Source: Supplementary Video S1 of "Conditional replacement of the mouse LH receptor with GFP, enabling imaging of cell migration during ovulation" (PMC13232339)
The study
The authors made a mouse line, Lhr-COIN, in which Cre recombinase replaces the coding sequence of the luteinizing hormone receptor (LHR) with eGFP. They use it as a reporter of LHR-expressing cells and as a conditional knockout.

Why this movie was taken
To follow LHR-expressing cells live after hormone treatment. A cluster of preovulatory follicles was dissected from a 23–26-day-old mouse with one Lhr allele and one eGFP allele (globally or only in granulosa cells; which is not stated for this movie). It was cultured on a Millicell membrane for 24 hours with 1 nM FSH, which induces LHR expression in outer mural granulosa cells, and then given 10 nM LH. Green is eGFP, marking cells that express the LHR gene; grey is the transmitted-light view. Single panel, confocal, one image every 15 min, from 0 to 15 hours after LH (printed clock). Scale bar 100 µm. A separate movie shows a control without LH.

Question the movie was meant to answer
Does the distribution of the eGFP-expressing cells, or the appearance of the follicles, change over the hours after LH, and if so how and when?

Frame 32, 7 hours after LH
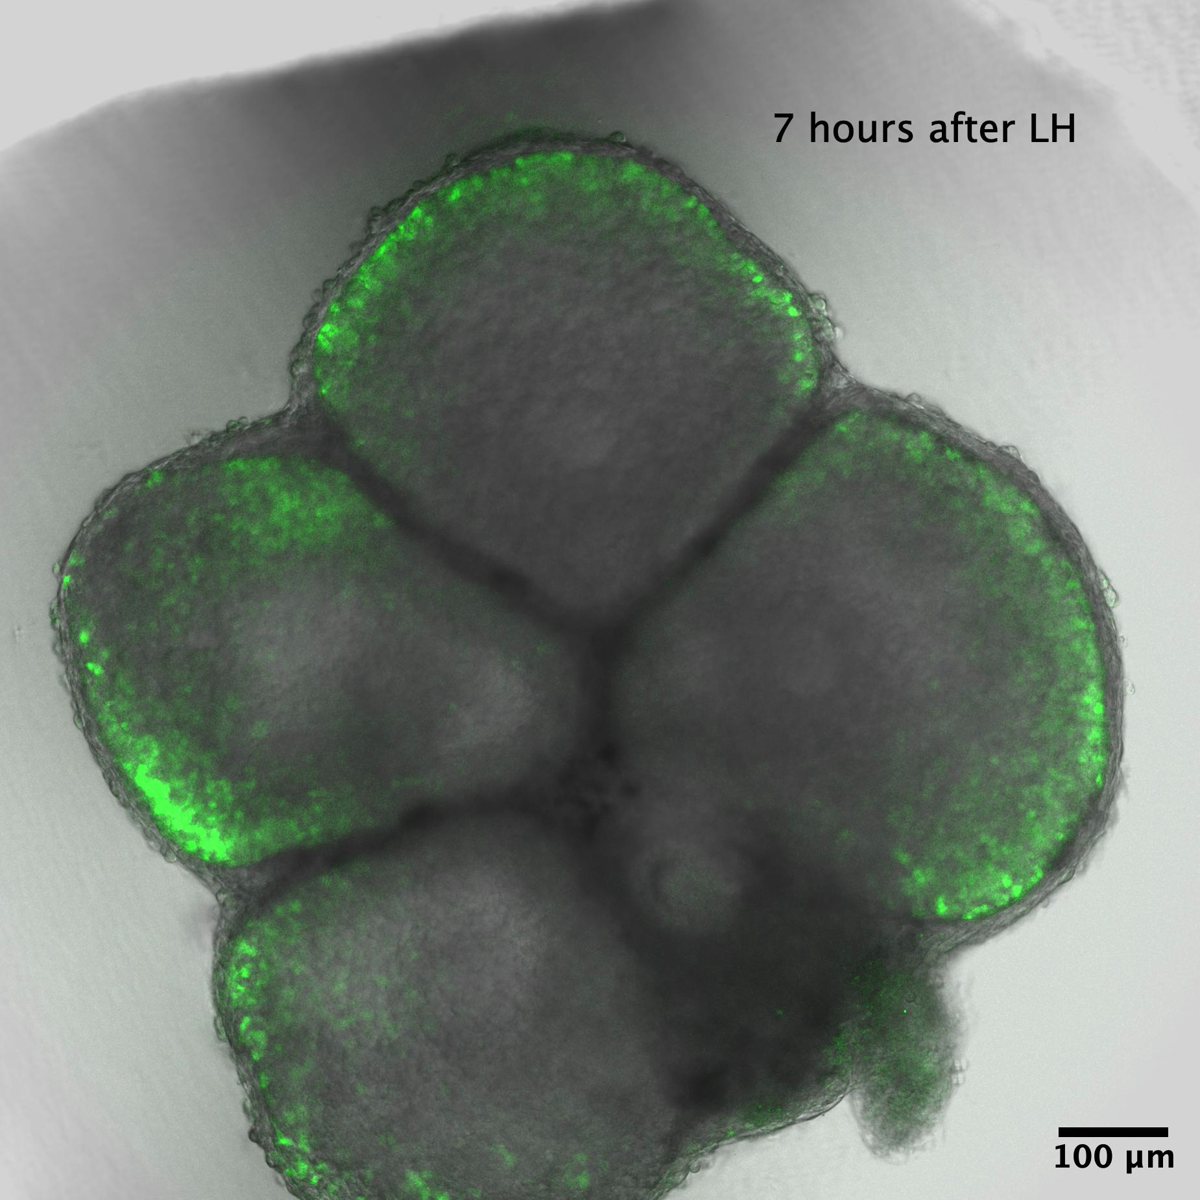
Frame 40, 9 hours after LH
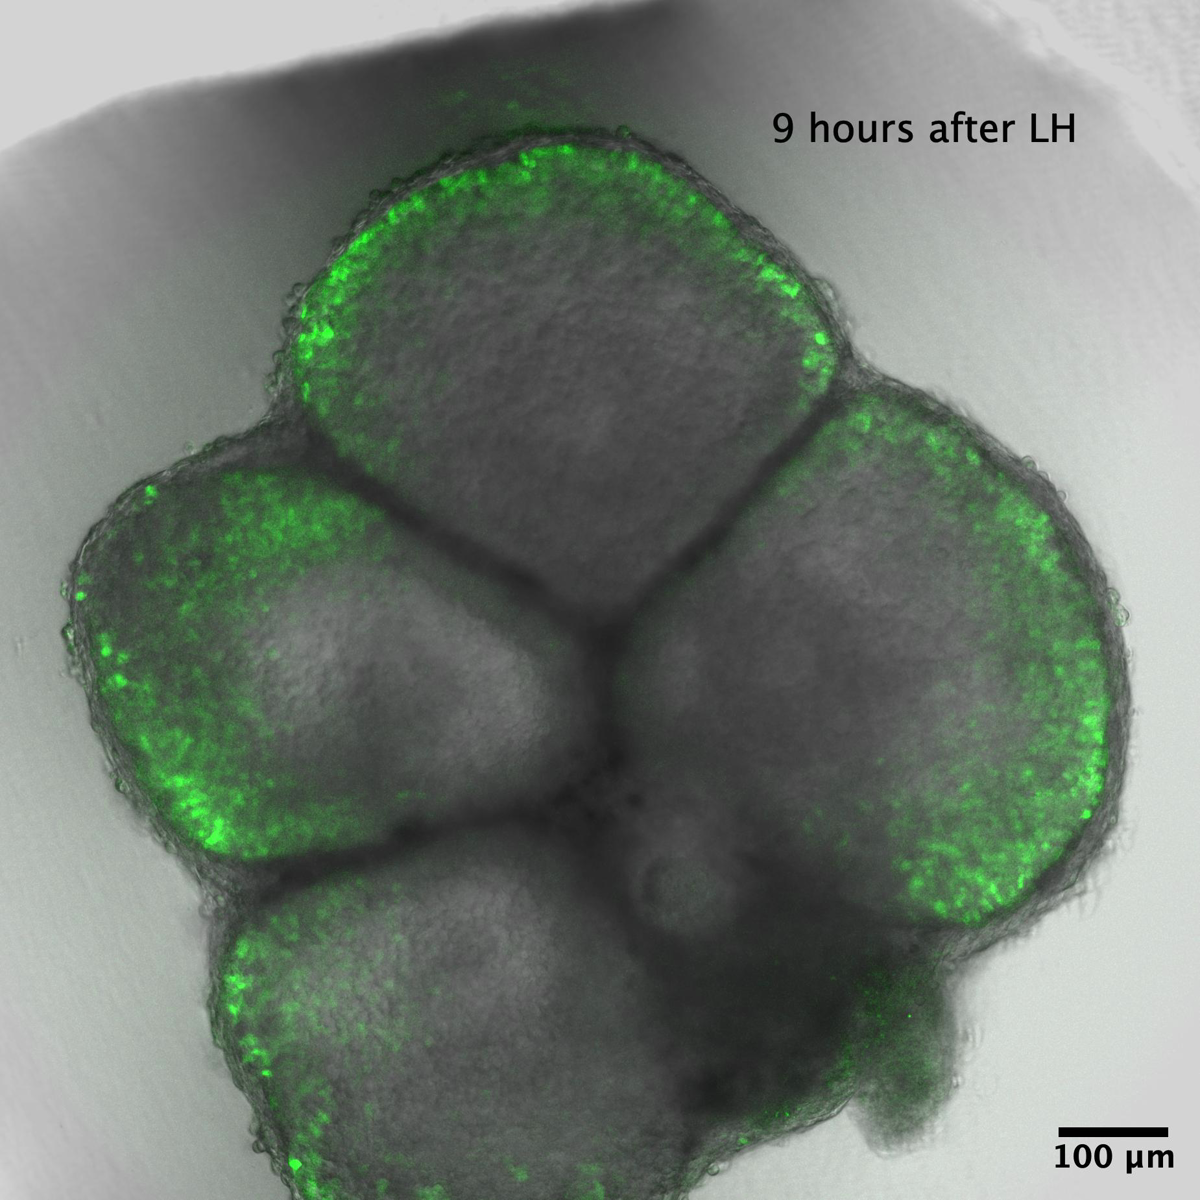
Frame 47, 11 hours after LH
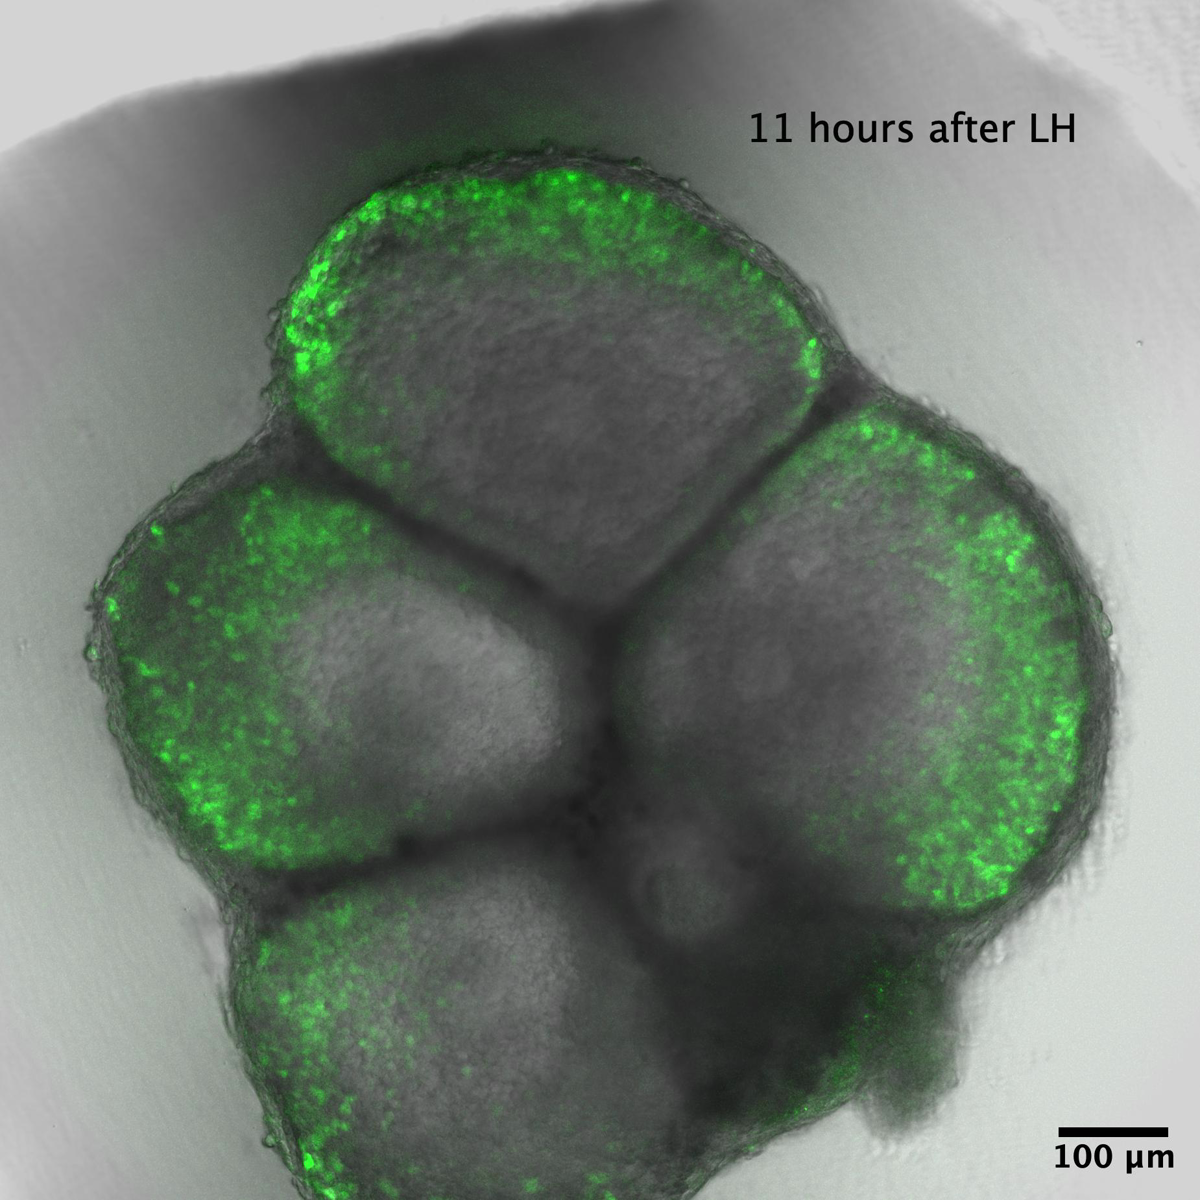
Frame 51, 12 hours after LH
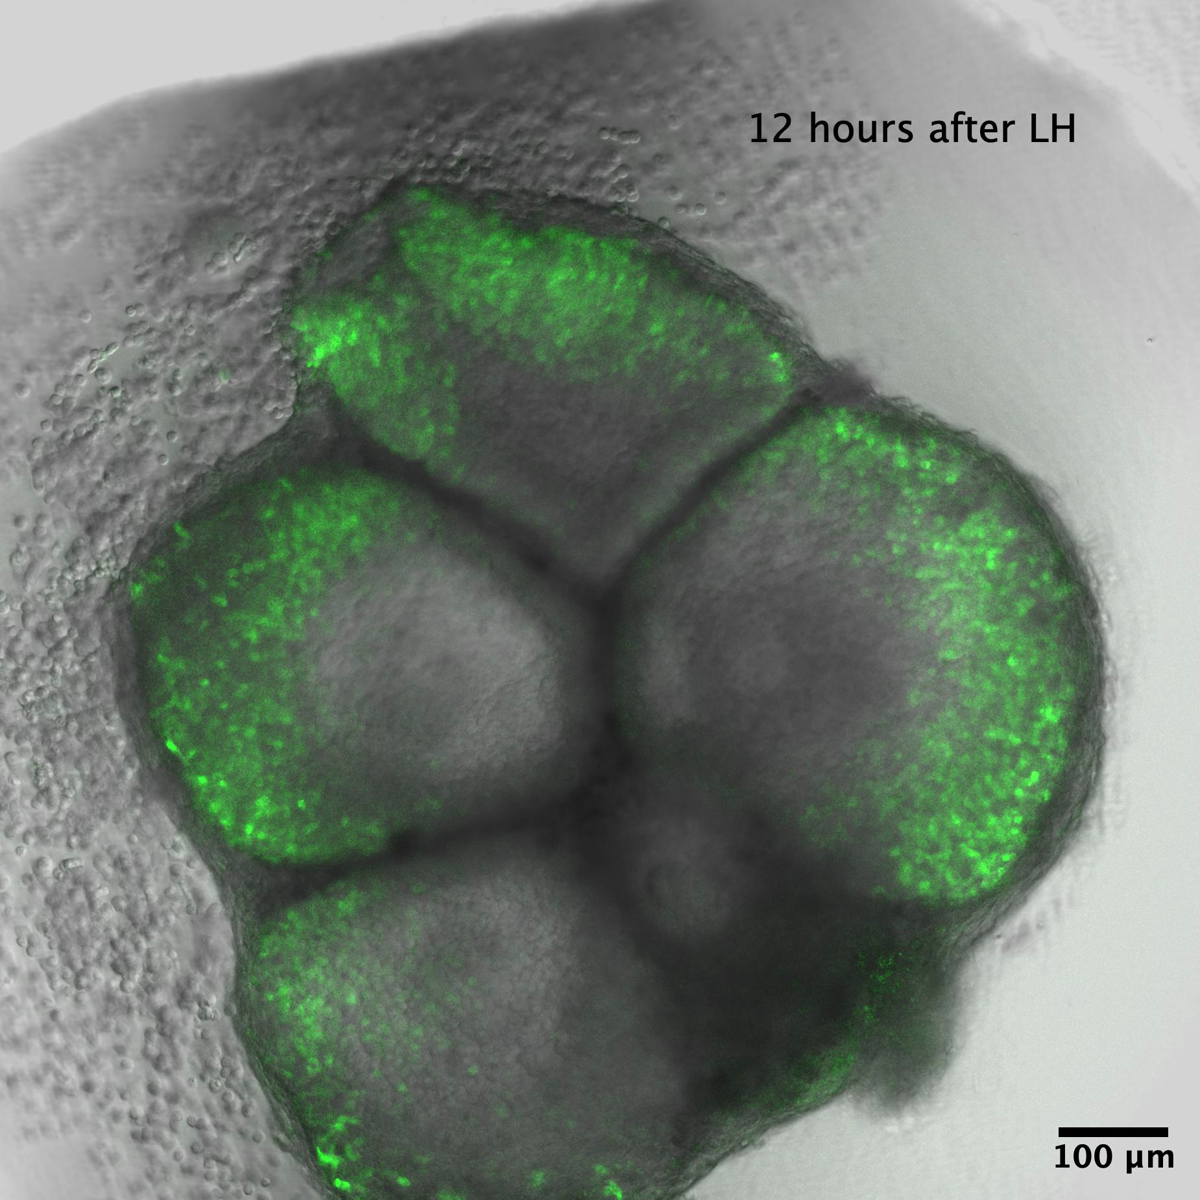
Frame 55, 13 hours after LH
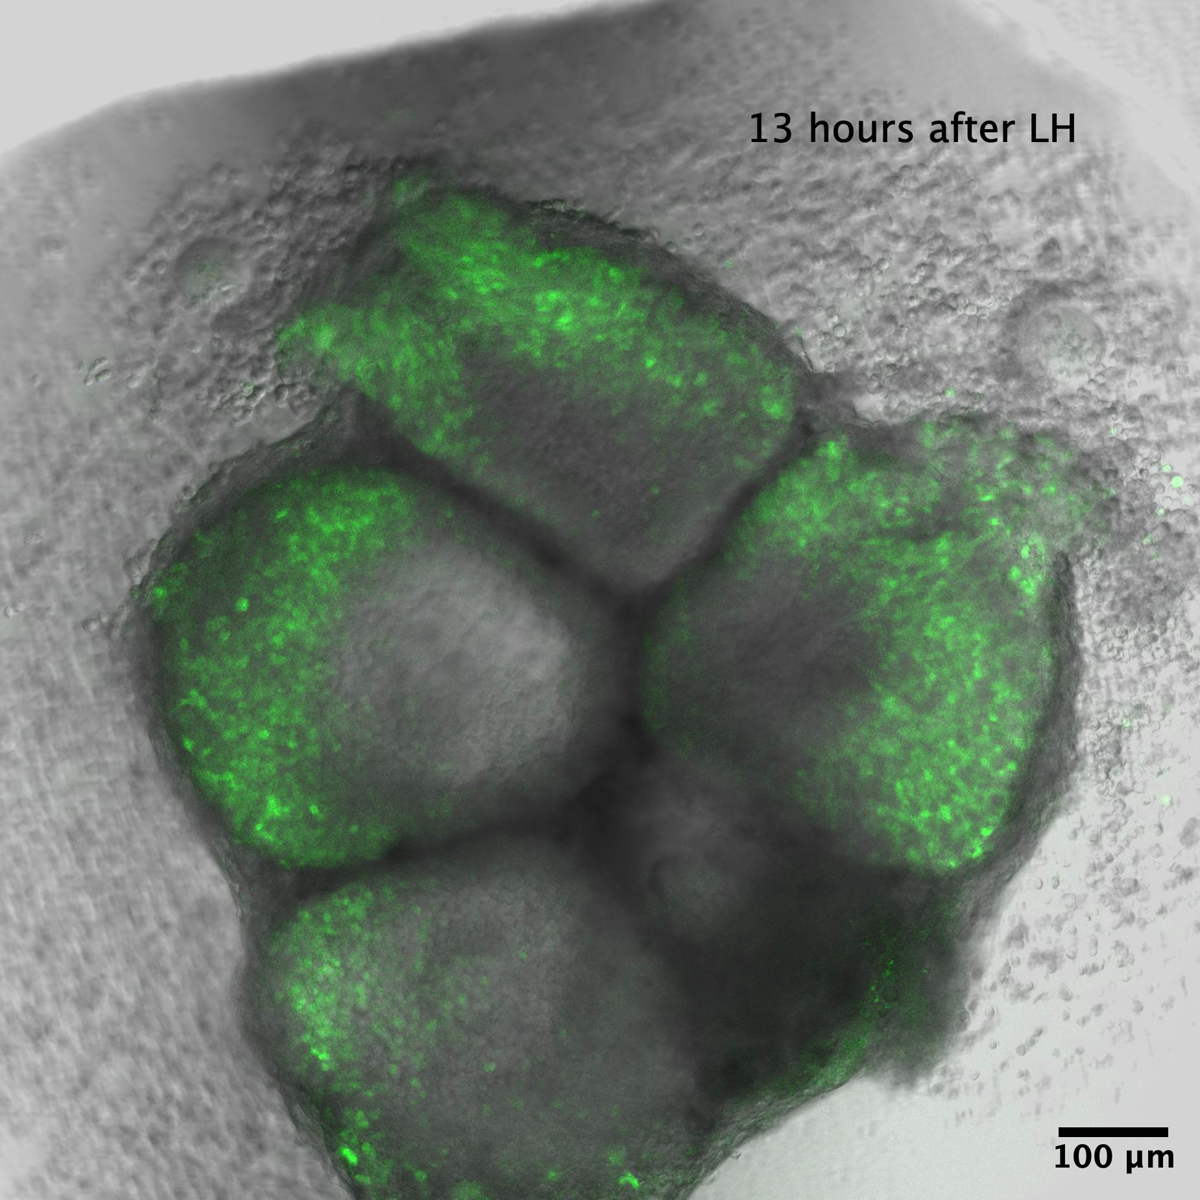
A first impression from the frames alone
LHR-expressing mural cells spread inward hours before rupture, while the right follicle is still full size. Frames: the eGFP layer hugs the wall until about 8 h. It then becomes a deep field of separate round cells by 10–12 h, with the right follicle still closed and not collapsed. The inner edge advances and many bright cells lie away from the wall. Knowledge: mural granulosa cells are usually described as fixed to the basal lamina until rupture or luteinization. Inference: LH triggers a delayed, partial ingression resembling an epithelial-to-mesenchymal change, well before wall breakdown. New Lhr-locus expression in inner cells or a shifted optical section could contribute.

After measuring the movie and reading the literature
Hormone-receptor cells spread inward before the follicle bursts
After the ovulation hormone is added, the glowing receptor-bearing layer of a mouse follicle's wall deepens before the follicle bursts; this is the paper's own main imaging result, though the steep late part coincides with the follicle starting to shrink and with deep tissue brightening where it lies.

Two tests that would prove migration cannot be run here: following single cells (my spot tracker failed its positive control) and looking at whole-follicle stacks (none exist). What follows is about where green lies in one optical section of one LH movie with four follicles.

Cells expressing the LH receptor sit in the outermost mural granulosa layers. The first reader saw this layer deepen before the follicle burst, and it does. In the right follicle the share of mural green lying 50-100 µm deep rises from 22% to 31% by 8 h and 48% by 12 h; it opens at about 13.3 h. The left follicle holds at 25-29% for 8 h, then reaches 46% at 12 h without rupturing. So the steep rise clearly precedes any rupture in two of four follicles. The top one rises mainly as it opens, and the bottom one is cut by the frame. Both control follicles stay low. The rise survives changes of threshold and capping of bright pixels, though capping shrinks the early part.

Two details need correcting. The right follicle's spread starts within hours and only steepens at about 9 h. And that follicle is just past its largest size: wall radius 278 µm at 9 h, 263 at 12 h. Published live imaging has follicles expanding to 8 h, then contracting.

From 9 h, tissue patches move inward largely together with the green edge in LH follicles and barely move in controls. Patches 60-90 µm deep brighten along their tracks in all four LH follicles, x1.56 to x2.16, against x1.13 and x0.77 in controls, where few patches could be tracked. The outer zone dims in two follicles and does not in the other two, so simple depletion of the wall fits only half. Optical clarity changes over the same hours. Contraction, cells from out of plane, optics, new expression and true ingression remain possible; the authors' constant whole-follicle eGFP (legend) argues against large new expression.

None of this makes the finding new. Inward migration is the paper's title and Video S1 caption; Fig 4 shows this cluster and enlarges this follicle, and reports 12% rising to 20% by 8 h in seven follicles. The same group had published ingression in fixed ovaries, a paper I could not open. The epithelial-to-mesenchymal idea is untested. What is left is narrow: the authors stopped measuring at 8 h because of shape change, so the steep phase is shown but not analysed.

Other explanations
Contraction and thickening alone, ~20% for the late phase: timing fits; a rough sphere estimate (my arithmetic) gives about 65 µm depth against 104 measured, so probably insufficient.
Optical section, tilt or clarity change, ~40% as an important contributor: transmitted-light texture in the right core falls from SD 4.2 to 2.2 by 7 h and returns to 4.2 by 13 h; green in the section is not conserved. Against its being everything: texture was as crisp at 0-2 h, when inner share was only 22-23%. A z-stack would decide; none is available.
New Lhr-locus expression or brighter eGFP inside, ~25% as a contributor: in-place brightening in 4 of 4 follicles fits. Against: authors report whole-follicle eGFP approximately constant over 12 h in 7 follicles (Fig S1 legend). An expression test cannot be run here.
Epithelial-to-mesenchymal change or loss of basal contact: untested; no laminin, adhesion marker or cell outline.
Display or saturation artefact as the sole cause, <5% for the late phase: survives thresholds and capping and is absent from controls.

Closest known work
Nearest opened: PMC13232339, the source: same movie, same claim; it quantifies only to 8 h.
PMC13271095 (passages opened): journal version, same claim in what I read.
PMC11567896 (passages opened): live mouse follicles expand to 8 h, contract, then rupture; same timing as the knee; passages read do not describe LHR-cell redistribution.
PMC13627737 (passages opened): lists migration of cells out of the apical region as a possible cause of apical thinning.
PMC12704752, PMC12306970 (word search only): no ingression result found.
Not opened (not in the open collection): PMC10873281, 'Luteinizing hormone stimulates ingression of mural granulosa cells within the mouse preovulatory follicle'; known by title and by the source's summary (fixed ovaries, 2-12 h after kisspeptin). It undercuts the premise that mural cells stay fixed until rupture.
Left as new: only the unquantified steep phase after 9 h and its in-place deep brightening, in one movie.

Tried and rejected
Dense optical flow: implausible outward motion up to 114 px in early windows; not used. Single-spot tracking against surrounding tissue: medians near zero, but implanted movers were recovered at only 2-3 µm of 10 and 3 of 20 µm, so it says nothing against individual migration. The patch tracker did recover an imposed shift exactly in 3 of 3 places, but it too could miss cells moving inside a patch. Whole-contour segmentation failed for the left and top follicles because of the dark meniscus, so depth is from the green edge there. Global laser or gain change: disfavoured, because the outermost patches go x1.03 (right), x0.75 (left), x0.50 (bottom), x1.30 (top) over the same hours. My first idea that the right follicle's behaviour (no outer depletion) was general was rejected: left and bottom do deplete. Tracks at 45-53 were not interpreted because the right follicle bulges towards rupture.

